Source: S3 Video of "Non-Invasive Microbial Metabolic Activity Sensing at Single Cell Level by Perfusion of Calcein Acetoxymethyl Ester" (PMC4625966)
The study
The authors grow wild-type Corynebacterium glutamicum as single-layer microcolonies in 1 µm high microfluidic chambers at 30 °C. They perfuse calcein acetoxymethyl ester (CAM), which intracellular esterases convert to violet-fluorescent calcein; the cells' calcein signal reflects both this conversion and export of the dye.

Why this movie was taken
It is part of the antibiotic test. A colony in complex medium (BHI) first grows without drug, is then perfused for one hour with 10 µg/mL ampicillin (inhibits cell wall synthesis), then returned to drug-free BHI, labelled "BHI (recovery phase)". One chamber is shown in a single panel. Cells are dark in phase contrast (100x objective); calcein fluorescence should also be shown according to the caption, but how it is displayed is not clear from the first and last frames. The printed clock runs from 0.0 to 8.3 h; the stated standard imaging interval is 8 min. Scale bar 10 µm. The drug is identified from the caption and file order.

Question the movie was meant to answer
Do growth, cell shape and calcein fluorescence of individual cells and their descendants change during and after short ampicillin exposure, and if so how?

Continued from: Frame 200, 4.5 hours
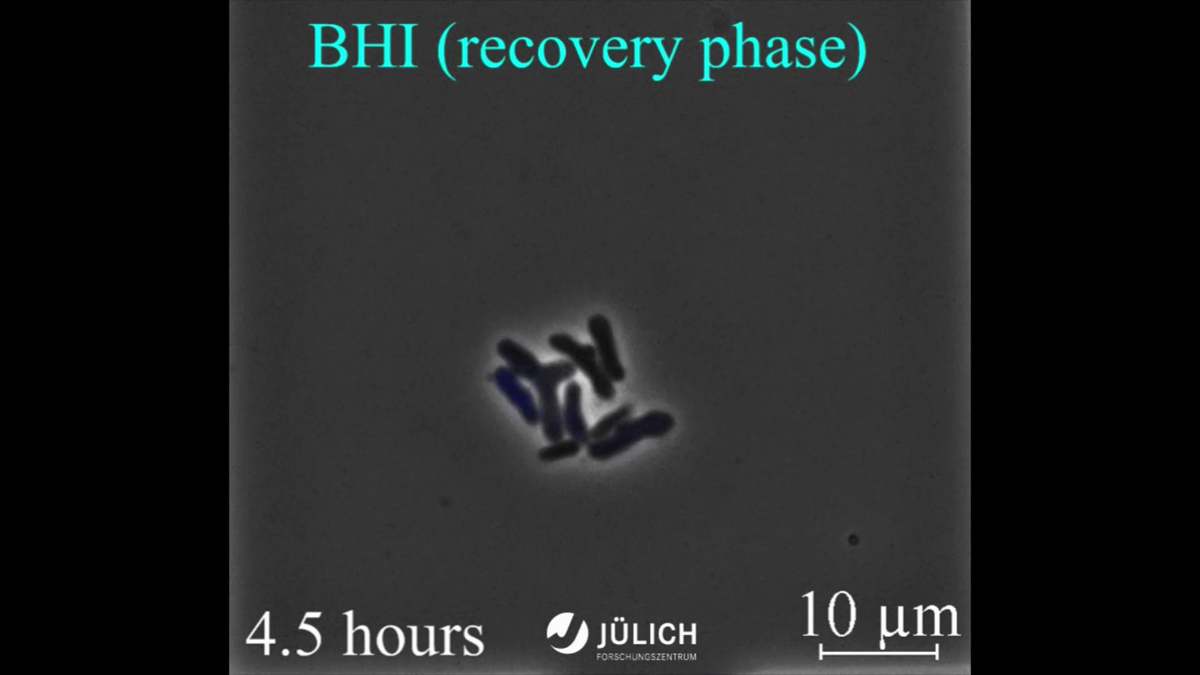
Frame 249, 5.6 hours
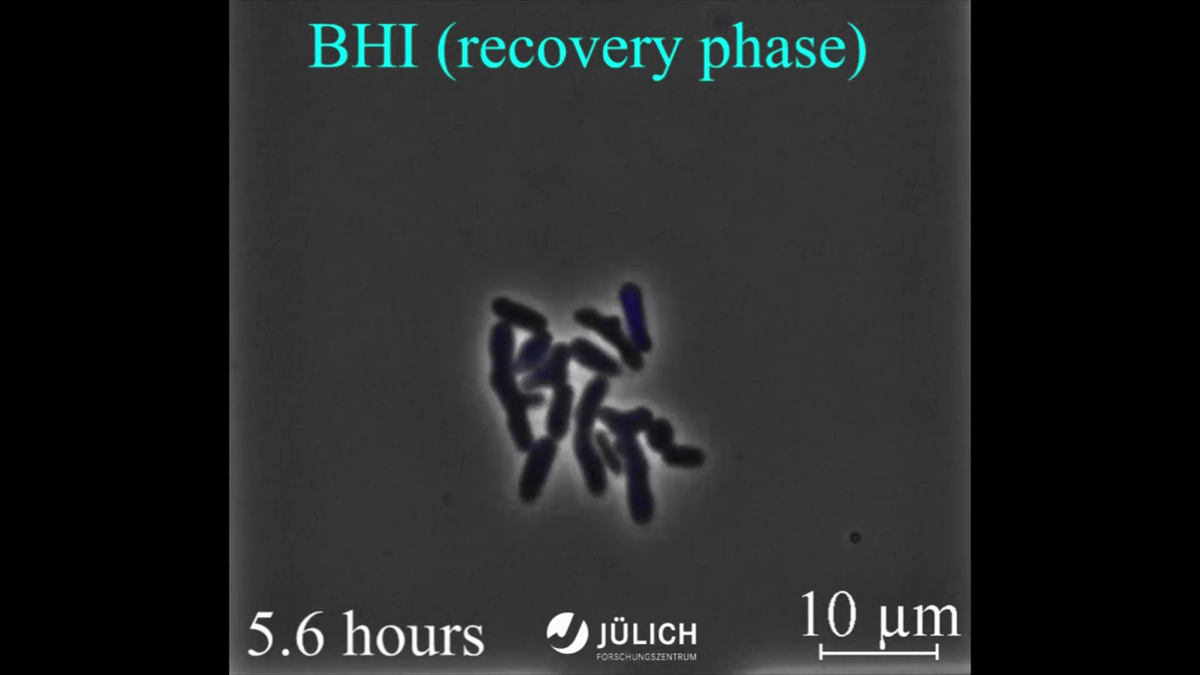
Division has resumed, and the surviving cells are using it to rebuild rods from misshapen bodies. The Y-shaped cell first lengthens all three arms, then snaps off a smooth rod from one at about 5.1 h, another by 5.3 h and the side branch by 5.5 h. The regrowing flank arm also branches, sheds its swollen end by 5.5 h, and that daughter splits by 5.6 h. New septa therefore form within the arms, probably because each ectopic pole builds normal wall and gives FtsZ a regular site.

The outer cell of the leftmost pair and the upright central cell grow to about 9 to 10 µm without evident division, so septation probably lags elongation. The outer cell also buds a side branch from 5.3 h, so branching affects at least three of the four regrowing cells.

Calcein does not predict recovery: growing cells are faint, whereas the upper pair's upright arm rebrightens without lengthening, perhaps because dye accumulates undiluted. Its bumped sister stays unlabelled and the pale flank arm remains a thin, depleted rod. The shortest cell leaves its place between 5.3 and 5.5 h, when a rod of similar size appears well outside the colony, so it was probably pushed loose and carried off by flow.

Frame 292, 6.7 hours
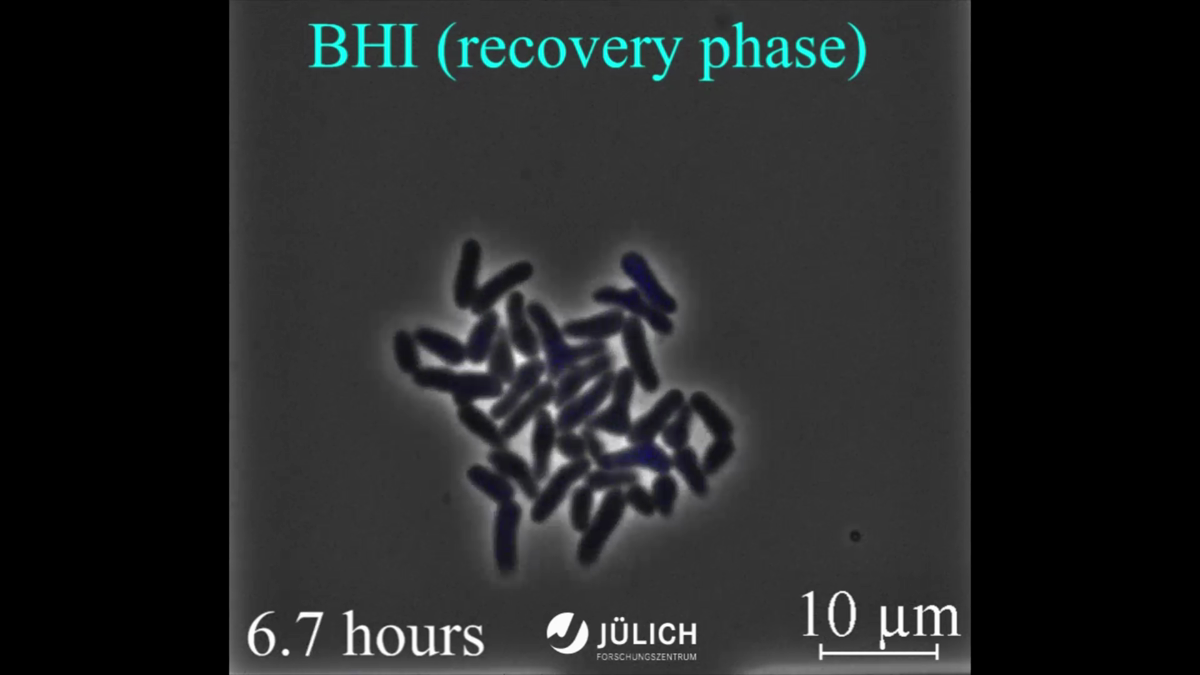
The regrowing lineages are back near their pre-drug pace, clearing a backlog of divisions: about 14 cells become roughly 40 in 1.1 h. That exceeds one doubling because long, multi-armed cells now septate repeatedly, while cell mass about doubles. The branched outer cell of the leftmost pair sheds an upper rod by 5.7 h, and its Y-shaped remainder begins splitting by about 6.4 h. The central cell releases a daughter by 5.7 h and fragments further by 6.4 h.

Most new cells are smooth rods, while wedge-shaped or forked bodies persist where the branches arose. Polar growth probably explains this: new wall builds normal arms, but the old misshapen wall is inherited rather than remodelled. Two such cores retain more calcein than most rods, perhaps through weaker export, envelope damage or less dilution.

The upper pair still does not lengthen, although the outer pole of its upright arm has begun to widen into a club. That bright arm fades after 6.1 h and its bumped sister faintly relabels, so esterase activity probably persists there with little growth. Neighbours push both outward. The pale flank cell stays a short, thin, unlabelled rod among them.

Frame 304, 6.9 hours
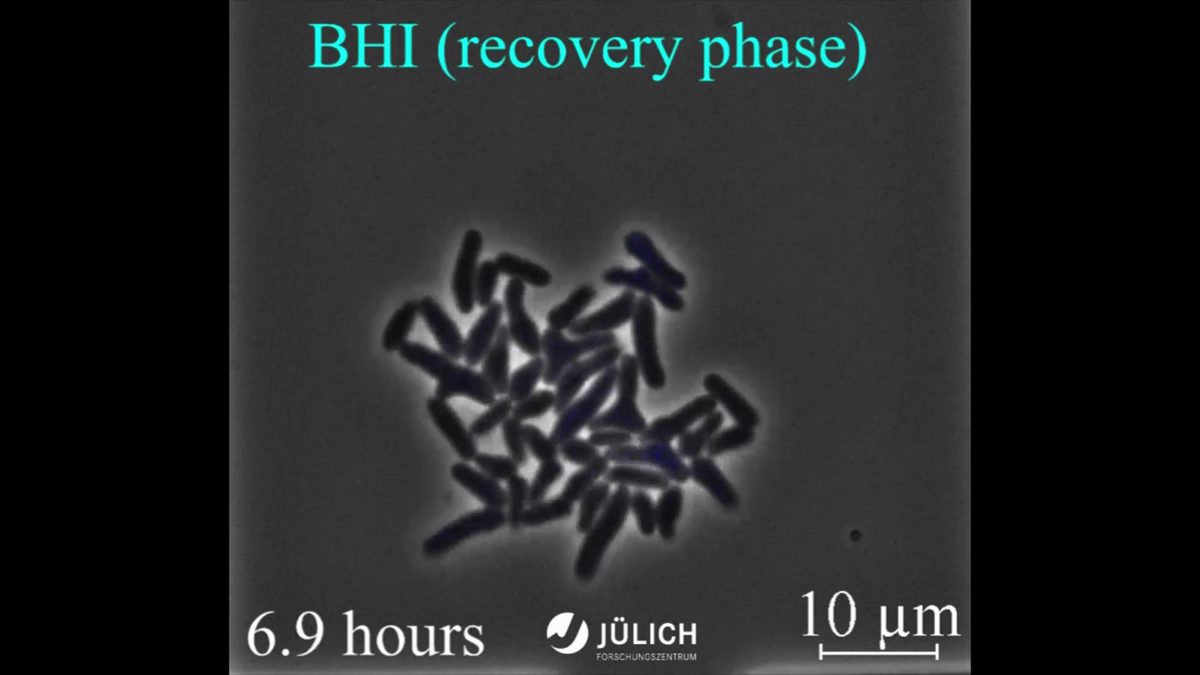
The regrowing cells keep dividing at close to their pre-drug pace, adding several cells in about 0.2 h, and one drug-deformed body has just released another normal rod. The forked cell at the colony's centre, still attached to its upper arm at 6.8 h, loses it by 6.9 h. The rod swings sharply aside with little calcein, while the blunt core keeps its faint signal. This supports inheritance of old, misshapen wall by the core, with probably new wall in the arm dividing normally. The core's extra dye may reflect weaker export or slower dilution.

Ordinary rods behave much like those before the drug. One in the upper-left V snaps by 6.8 h, so the outer envelope again seems to tear on one side. The parallel rods beside the fork are still whole; in one of them, a tapered spindle, calcein is concentrated toward one end, which may mean that a septum has already divided its cytoplasm. The snapping swings, along with growth, shift neighbours and open gaps in the colony.

The brightest wedge-shaped core stays labelled. In the original upper pair the upright arm is now about 6.2 µm against 5.8 at 6.1 to 6.7 h, with a broader outer pole, so it may be starting to grow slowly almost five hours after washout; its bumped sister shows no change.

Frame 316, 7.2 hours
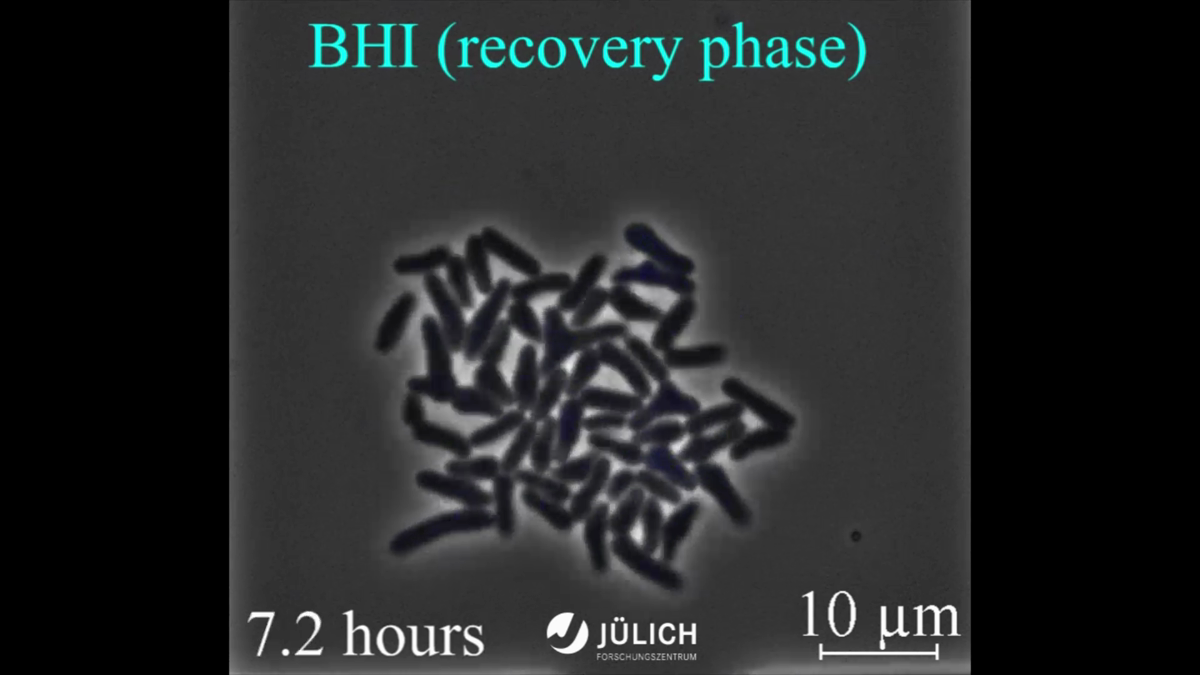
The regrowing lineages are dividing faster than a one-hour doubling would predict, from roughly 45 to nearly 60 cells in about 0.3 h, so they are probably still working through delayed septations. The long smooth rod below the original upper pair stays whole at 7.1 h and snaps into a V by 7.2 h. The thick body on the left flank also appears to break into angled pieces by then, and the triangular core near the centre sheds its upright arm, leaving a blunt, faintly labelled remnant.

The central spindle-shaped rod separates by 7.1 h into sisters with unequal calcein, and a parallel rod beside it hinges open in the same interval. The spindle's signal was already concentrated toward one end at 6.9 h, so a septum had probably closed off the two cytoplasms before the envelope tore, letting each half set its own balance of conversion and export.

The wedge-shaped core stays brightest, so label still marks mainly old, slow or deformed cells. The upper pair keeps its dye; its upright arm is slightly longer than at 6.7 h, with a widening outer pole, and its bumped sister does not lengthen.

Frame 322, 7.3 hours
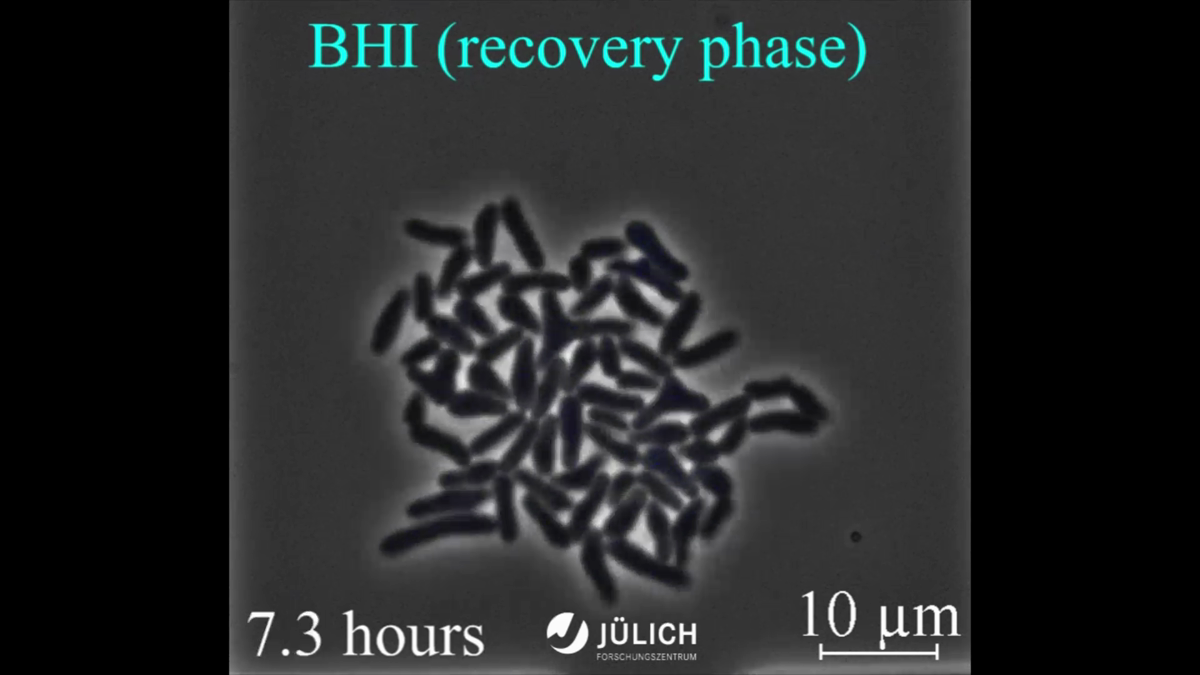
Division continues across the recovering colony, and at least four rods snap within this single imaging step. The bent rod beside the central forked core becomes two short rods at an angle. Others fold into V shapes beneath the original upper pair, in the flank chain opposite the left edge, and just outside the wedge-shaped core. These are scattered, unsynchronised events; the bend already present in the first rod probably reflected crowding or a partly torn envelope. As daughters swing and lengthen, they push neighbours outward, displacing the flank chain and the upper-left cells.

The broad cores persist while their arms grow: the triangular one extends its side arms, which fits new polar wall being added to an old, misshapen body. The wedge-shaped core dims slightly, but one step cannot distinguish export from dilution or fluctuation. The upper pair does not measurably lengthen in this step.

The labelled daughter of the central spindle is now a smooth, continuous rod that has lengthened since it separated, while its dim sister lies beside it. The daughter that kept the dye is thus growing normally, so label here does not mark arrest.

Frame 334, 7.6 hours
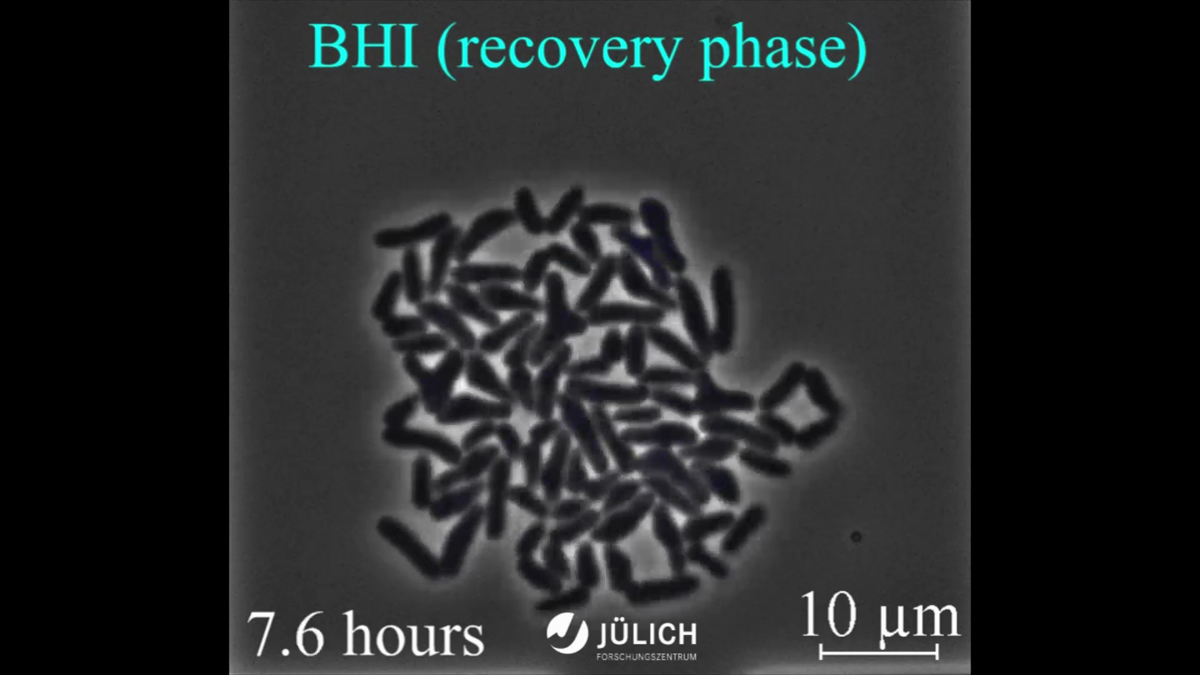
The regrowing lineages continue a scattered but dense round of divisions, reaching roughly 80 cells, so their pace now looks closer to the pre-drug doubling time. The long rods at the lower-left edge snap by 7.5 h, the outermost opening into a wide V. On the opposite flank, two facing rods each fold at mid-length, turning their narrow loop into a four-cell ring by 7.5 h. Near-simultaneous division fits closely related cells of similar cycle age, and residual envelope hinges probably hold the corners together. A top-edge rod bends by 7.5 h and reaches a sharp V by 7.6 h.

The triangular core appears to shed its inner arm by 7.6 h but keeps the opposite one, again releasing a rod from a persistent misshapen body. The spindle's labelled daughter lengthens to about 7.5 µm as its calcein fades, compatible with dilution or export.

The upper pair rotates as neighbours push it, still labelled, so its esterases probably remain active. Its upright arm gains a few tenths of a micrometre and its outer pole swells further, a slow and misshapen growth far below that of the surrounding rods; the bumped arm is not clearly longer.

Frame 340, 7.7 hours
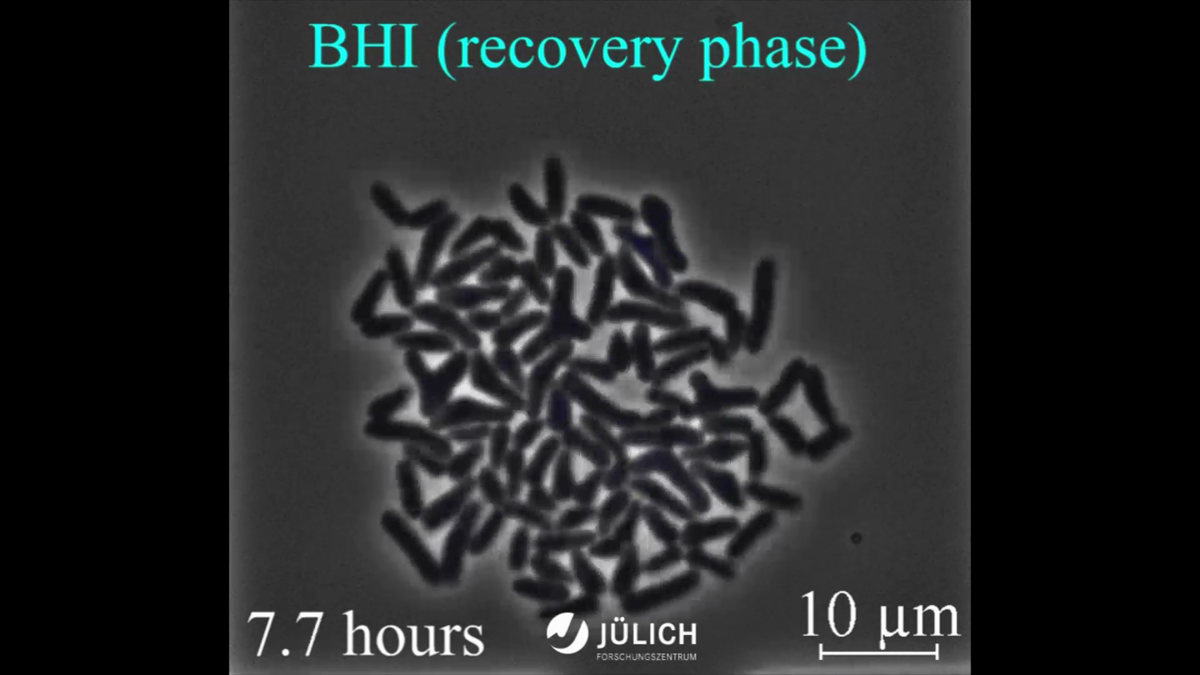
The spindle's labelled daughter now divides in turn, and its two halves again carry unequal calcein. A short, blunt cell of about 3 µm keeps most of the label, while the longer rod that appears to be its sister swings away nearly empty. The signal was already stronger toward that end, so a septum had probably separated the cytoplasms before the envelope tore. Unequal sharing thus occurs in two successive divisions of one lineage, the dye staying each time with one end. The blunt half may have inherited more old, drug-era wall, or simply export dye less well.

Elsewhere, several long rods snap within this one imaging step: the outermost upper-left rod opens into a V, and others fold along the top edge and below the original upper pair. Daughter swings and growth push the margin outward. The four-cell ring stretches as its sides lengthen, its corners still mostly joined.

The triangular and wedge-shaped cores persist. The upper pair stays labelled; the club-shaped pole of its upright arm is slightly broader, and neither arm clearly lengthens within this step.

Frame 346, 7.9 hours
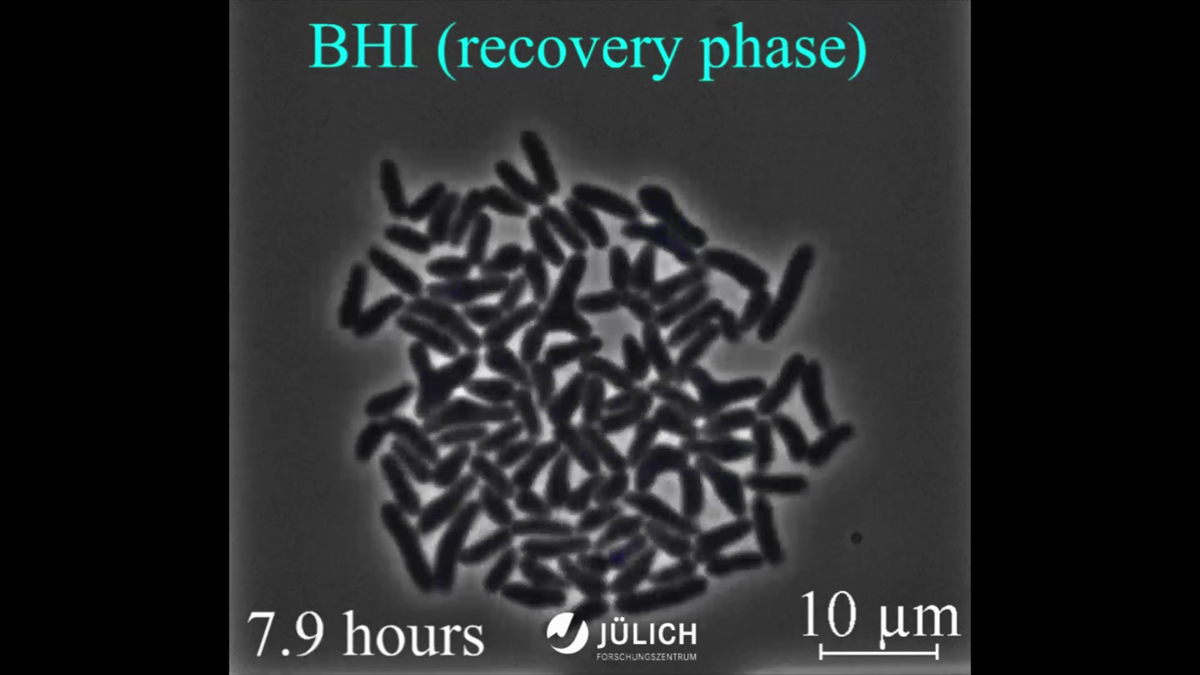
The recovering lineages go through another dense burst of divisions in one imaging step, taking the colony to roughly 100 cells, so regrowth remains vigorous. The long curved rod at the centre becomes shorter, angled rods, and the rod below the original upper pair, already bent at 7.7 h, separates into two. Swinging daughters close gaps, open others and push the margin outward.

The four-cell ring on the flank opens at one corner. Its envelope hinge probably tore as the lengthening sides strained it, showing that these links outlast division but are not permanent.

The arched, faintly labelled body in the lower interior snaps at its long arm, which swings downward as a straight rod. The curved remnant persists, again suggesting inherited old wall.

Calcein remains changeable: the blunt spindle-derived half loses most of its signal, while a small cell near the lower margin becomes the brightest. Retention is therefore not fixed by inherited wall alone; shifts in export or CAM entry are plausible. The upper pair dims slightly and rotates. Its upright arm is now plainly club-shaped, about 2.2 µm across at the outer pole, so a weak or uncontrolled patch of wall probably grows there.

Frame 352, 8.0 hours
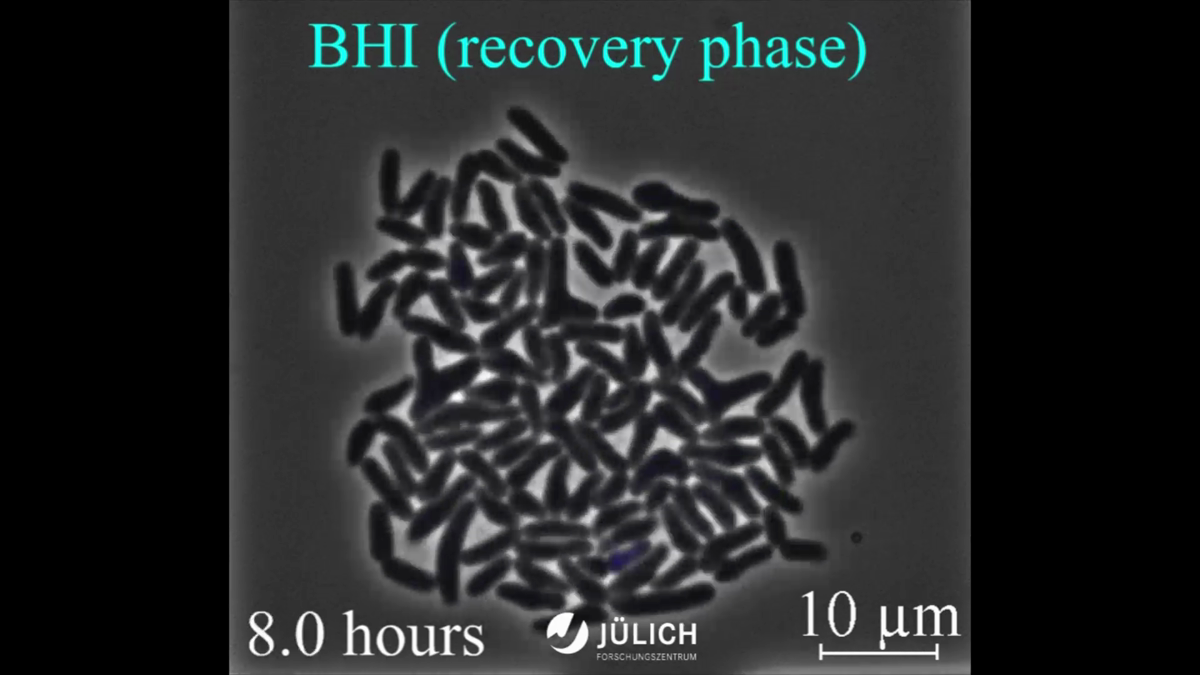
The recovering cells keep dividing, and one drug-deformed core now loses another arm. The triangular body beside the large interior gap no longer carries its lower-left arm, leaving an L-shaped cell with one upright arm and a blunt foot. The arched body in the lower interior is likewise reduced to a short, faintly labelled curve, now clearly apart from its long arm. Division is thus trimming regrown arms from old wall rather than reshaping that wall.

Snapping also continues among ordinary rods within this imaging step: the outermost lower-left rod folds outward, an upright lower-right rod opens into a V, and the long rod on the upper-right margin appears to split unequally. Their swings rearrange neighbours and reshape the gaps.

Calcein stays in the blunt part as the tapered upper-left body appears to divide, again suggesting separate cytoplasms. The small cell near the lower margin brightens further, through greater conversion or weaker export. The original upper pair turns nearly parallel and dims while its club-shaped arm reaches about 7 µm. Slow lengthening as the label falls fits dilution and returning export, so the low signal need not mean that its esterases have stopped.

